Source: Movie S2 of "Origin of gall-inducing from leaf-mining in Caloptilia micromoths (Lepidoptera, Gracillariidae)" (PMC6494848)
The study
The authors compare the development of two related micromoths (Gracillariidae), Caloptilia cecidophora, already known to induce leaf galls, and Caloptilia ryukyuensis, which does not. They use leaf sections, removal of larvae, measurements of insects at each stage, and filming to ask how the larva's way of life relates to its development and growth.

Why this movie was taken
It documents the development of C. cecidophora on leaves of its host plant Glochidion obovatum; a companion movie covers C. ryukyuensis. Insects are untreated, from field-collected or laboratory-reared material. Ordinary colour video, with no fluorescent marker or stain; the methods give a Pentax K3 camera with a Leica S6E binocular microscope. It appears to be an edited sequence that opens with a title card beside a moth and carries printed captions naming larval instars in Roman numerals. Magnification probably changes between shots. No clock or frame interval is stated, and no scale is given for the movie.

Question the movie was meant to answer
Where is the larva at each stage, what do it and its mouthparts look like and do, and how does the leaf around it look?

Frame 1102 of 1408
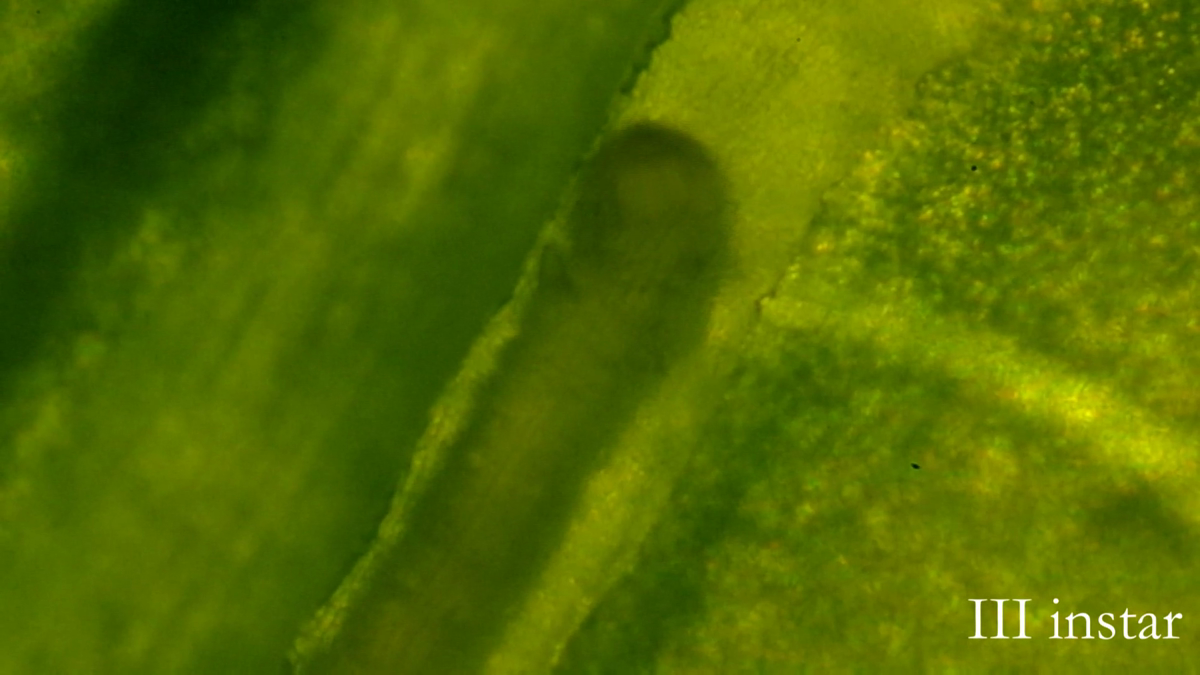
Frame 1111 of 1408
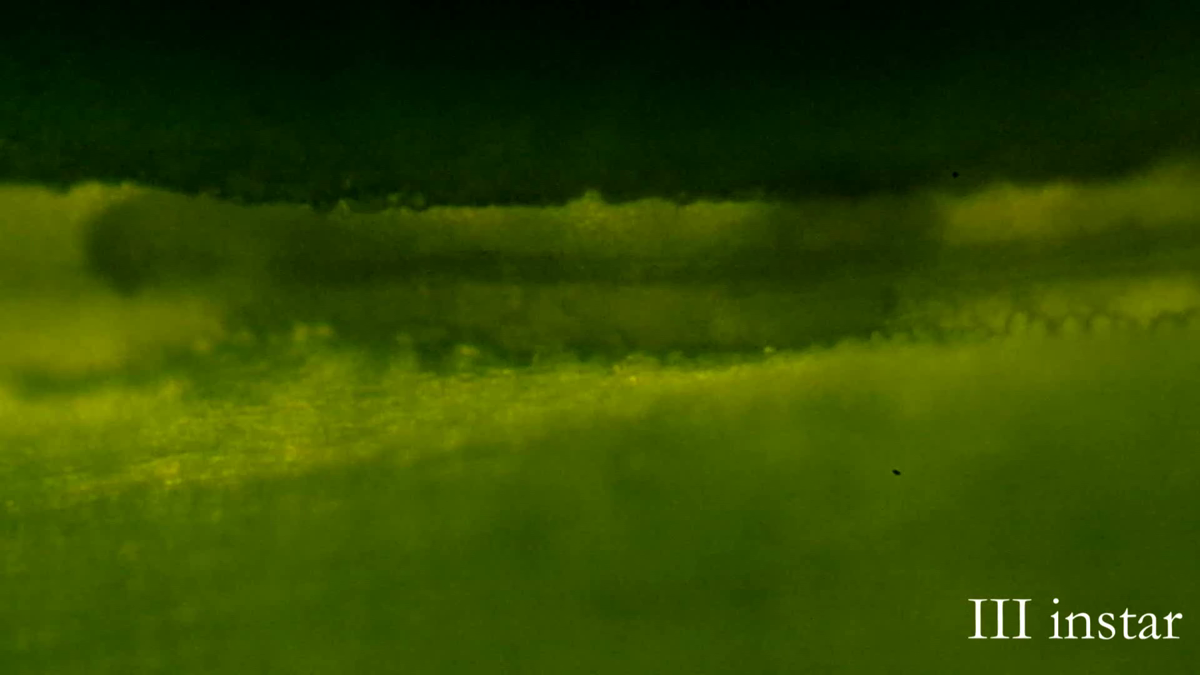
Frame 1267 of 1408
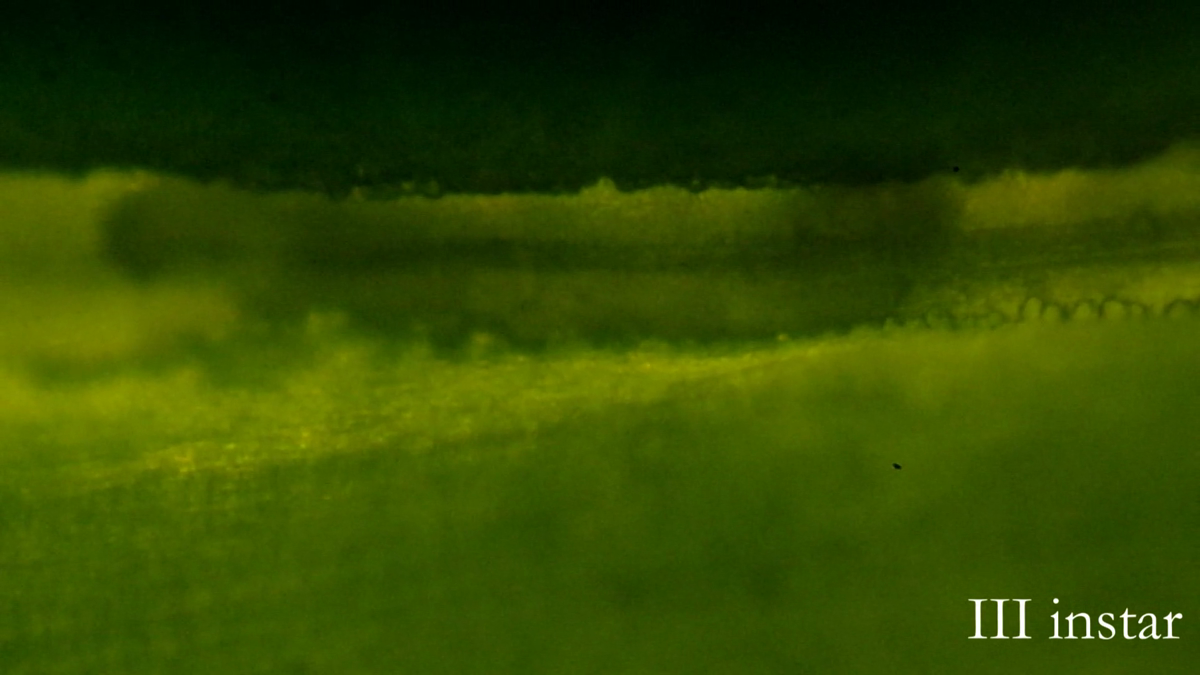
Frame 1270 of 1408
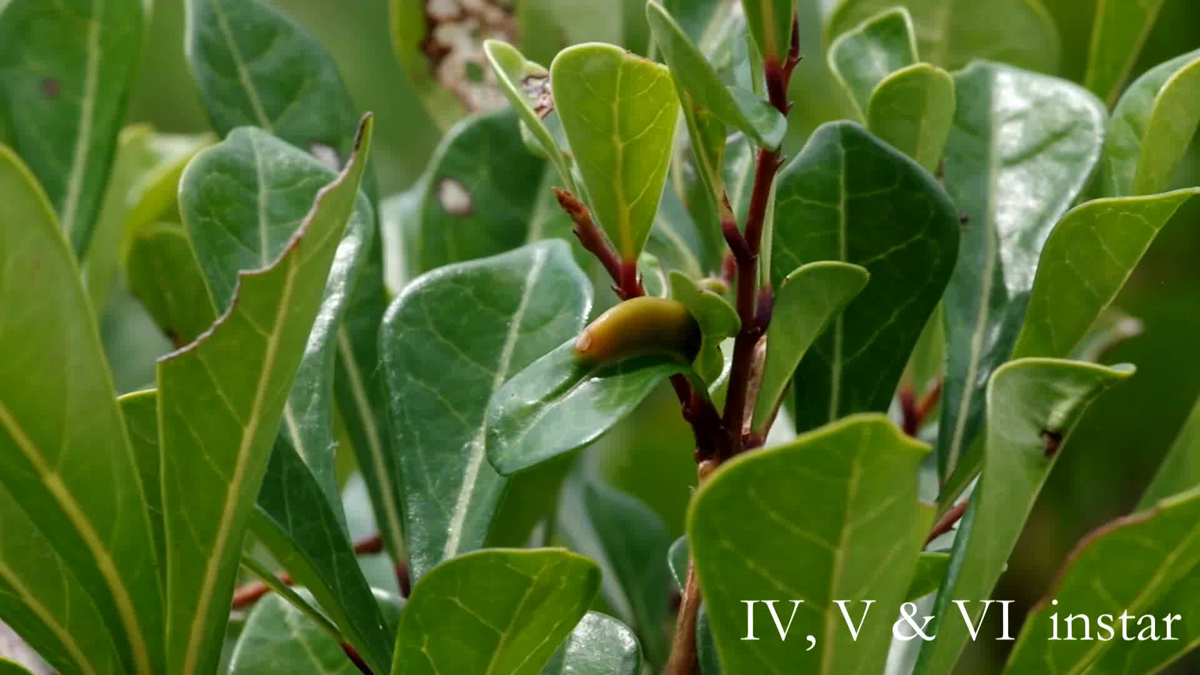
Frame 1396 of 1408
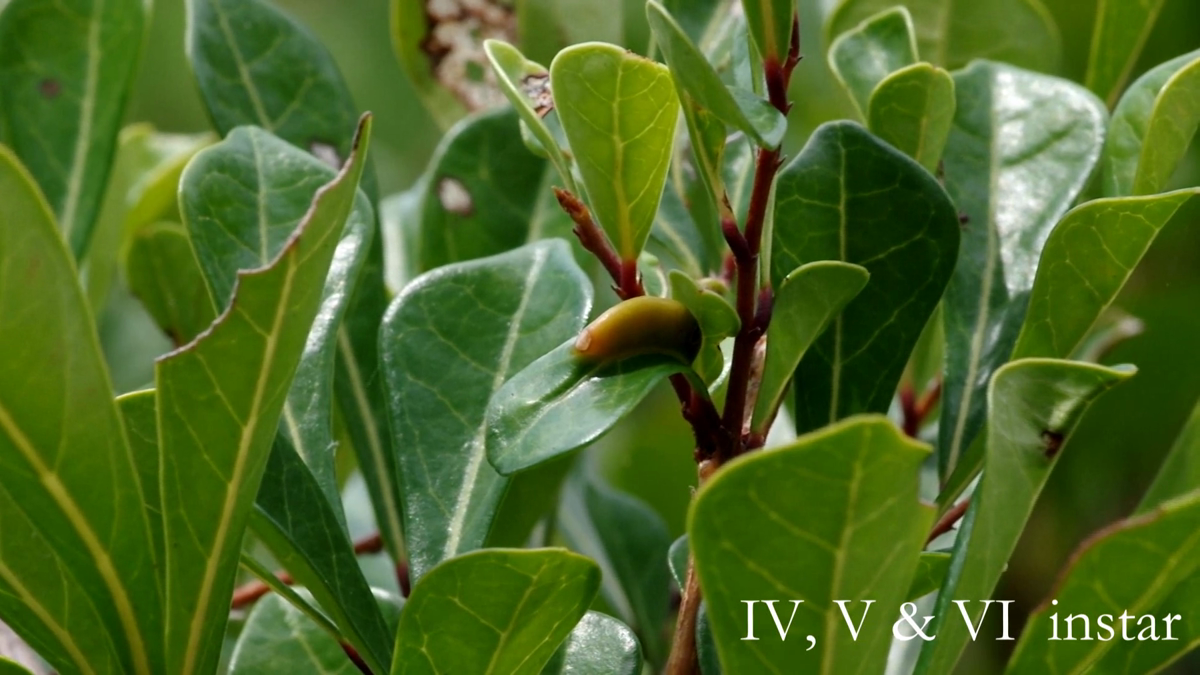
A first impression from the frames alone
Smooth, dome-shaped cells bulge into the larval cavity before any visible gall. Seen: a row of separate, rounded, cell-sized domes faces the space, and it stays fixed while the larval end moves. Inference: the smooth outlines suggest intact turgid cells rather than bitten remnants, so they may be early callus. That would place the plant's response in the third-instar mine, before the capsule at 1270, as reported (PMC12895181). Mesophyll or vein-sheath cells simply exposed by feeding, rounding up into free space, would look the same.

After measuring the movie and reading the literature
Rounded leaf cells line the young caterpillar's chamber
In one film shot a row of six or seven rounded, fixed bumps borders the third-stage caterpillar's leaf chamber, matching the swollen cells the authors sectioned and the scalloped chamber edge they drew for this gall-making moth, although the film alone cannot show that the cells grew.

Caloptilia cecidophora begins as a leaf miner and then makes its host grow a gall. The question was whether a row of rounded bumps in the last third-instar shot is an early sign of that response.

The tests that would prove it, cell division, wall formation and growth over hours, cannot be run on this film. The shot has no age or scale, and the companion movie of the non-galling relative never shows a comparable edge-on wall.

The row itself is real. Six clear domes, perhaps seven, line the right part of one wall, 16-33 px apart, with contrast about ten times that of control strips. After correction for drift the profile stays the same, with no change in dome width, while the right end of the larva moves. It is also limited: one leaf, one stretch of wall. Of three third-instar mine shots, one has a clear row, one has weaker scallops and one shows no regular row, though its walls are blurred.

Indirect calibration gives a spacing of very roughly 22-45 um, which overlaps both swollen and ordinary spongy cells in the sections. So size does not decide between cells swollen by the larva and cells merely exposed by feeding.

The source paper goes most of the way. At six days after hatching, two days into the third instar, sections show hypertrophied, dividing cells facing the insect chamber (Fig. 1C). Rounded cells protrude into the mine in the control leaf and are absent when the larva was killed at day three (Fig. 2B). Most directly, supplementary Fig. S1 draws the third-instar mine of this species with dome-shaped bumps along both edges, and that of C. ryukyuensis with smooth edges. The drawing is not data, and its legend does not explain the bumps, but it shows the authors regarded this edge as typical of the gall-maker. It also counts against pleated epidermis, since both species fold the mine with silk.

I therefore judge swollen cells of the starting gall the likeliest identity (about 72%), exposed ordinary cells next (19%) and pleats third (7%). That the plant responds already in the third-instar mine is the paper's main result; the later paper named by the first reader only cites it. Related responses are known in Borboryctis euryae and the boxwood midge. All that remains new is a live, unstained view in one shot.

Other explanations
1. Ordinary mesophyll or vein-side cells exposed by chewing or mine separation, rounding into the space (about 19%). For: chewing mandibles in the third instar; ordinary spongy cells are rounded too (Fig. 2B right); size overlaps. Against: the authors draw the bumps only for the gall-maker, though that is a drawing; S3 could not test it.
2. Pleats of lower epidermis or cuticle gathered by silk (about 7%). For: folded cuticle is scalloped in the sister species (Fig. S5D); silk folds the epidermis in this species. Against: domes are separate, unequal and filled, and Fig. S1 draws smooth edges in the sister species, which also folds its mine with silk.
3. Optical artefact (about 2%). Against: the pattern moves with the leaf during drift; control strips are flat.

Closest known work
PMC6494848 (source; opened, text read in full): nearest known. Same species, host and stage, with the swollen cells sectioned, larva-removal and sister-species comparisons, and the bumpy mine edge drawn in Fig. S1. Left as new: only that the domes can be seen live and unstained in one shot.
PMC12895181 (opened, keyword passages): the paper cited by the first reader repeats Guiguet 2019; no independent evidence here.
PMC6303051 (opened, keyword passages): Borboryctis euryae induces callus in its mine, but in the fourth instar and another host.
PMC11821084 (opened, keyword passages): in Monarthropalpus flavus on boxwood, SEM shows cells budding from spongy parenchyma at the larval chamber and becoming spherical or oval; a fly, another plant.
PMC6812778 (opened, keyword passages): transcriptomes of young and mature galls of the same moth and host; no third-instar mine wall anatomy in the passages read.

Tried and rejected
Sizing in micrometres: indirect, via head capsule and an assumed equal larva, so not used as a test. The SEM panel labelled third instar (Fig. S4B) shows mouthparts that look too large for a 0.15 mm head, so the scale or stage label there may be off and the calibration is weak. A first contour trace failed on a code error; the repeat merges small domes (n=4), so intensity peaks were used for counts. Bright-grain spacing in mesophyll of shot 778 (10.8 px) may reflect chloroplast clusters or highlights and was not used as cell size. Peak counts along 925-1102 strips are mostly texture and not used as dome counts. Movie S3 could not serve as a negative control.

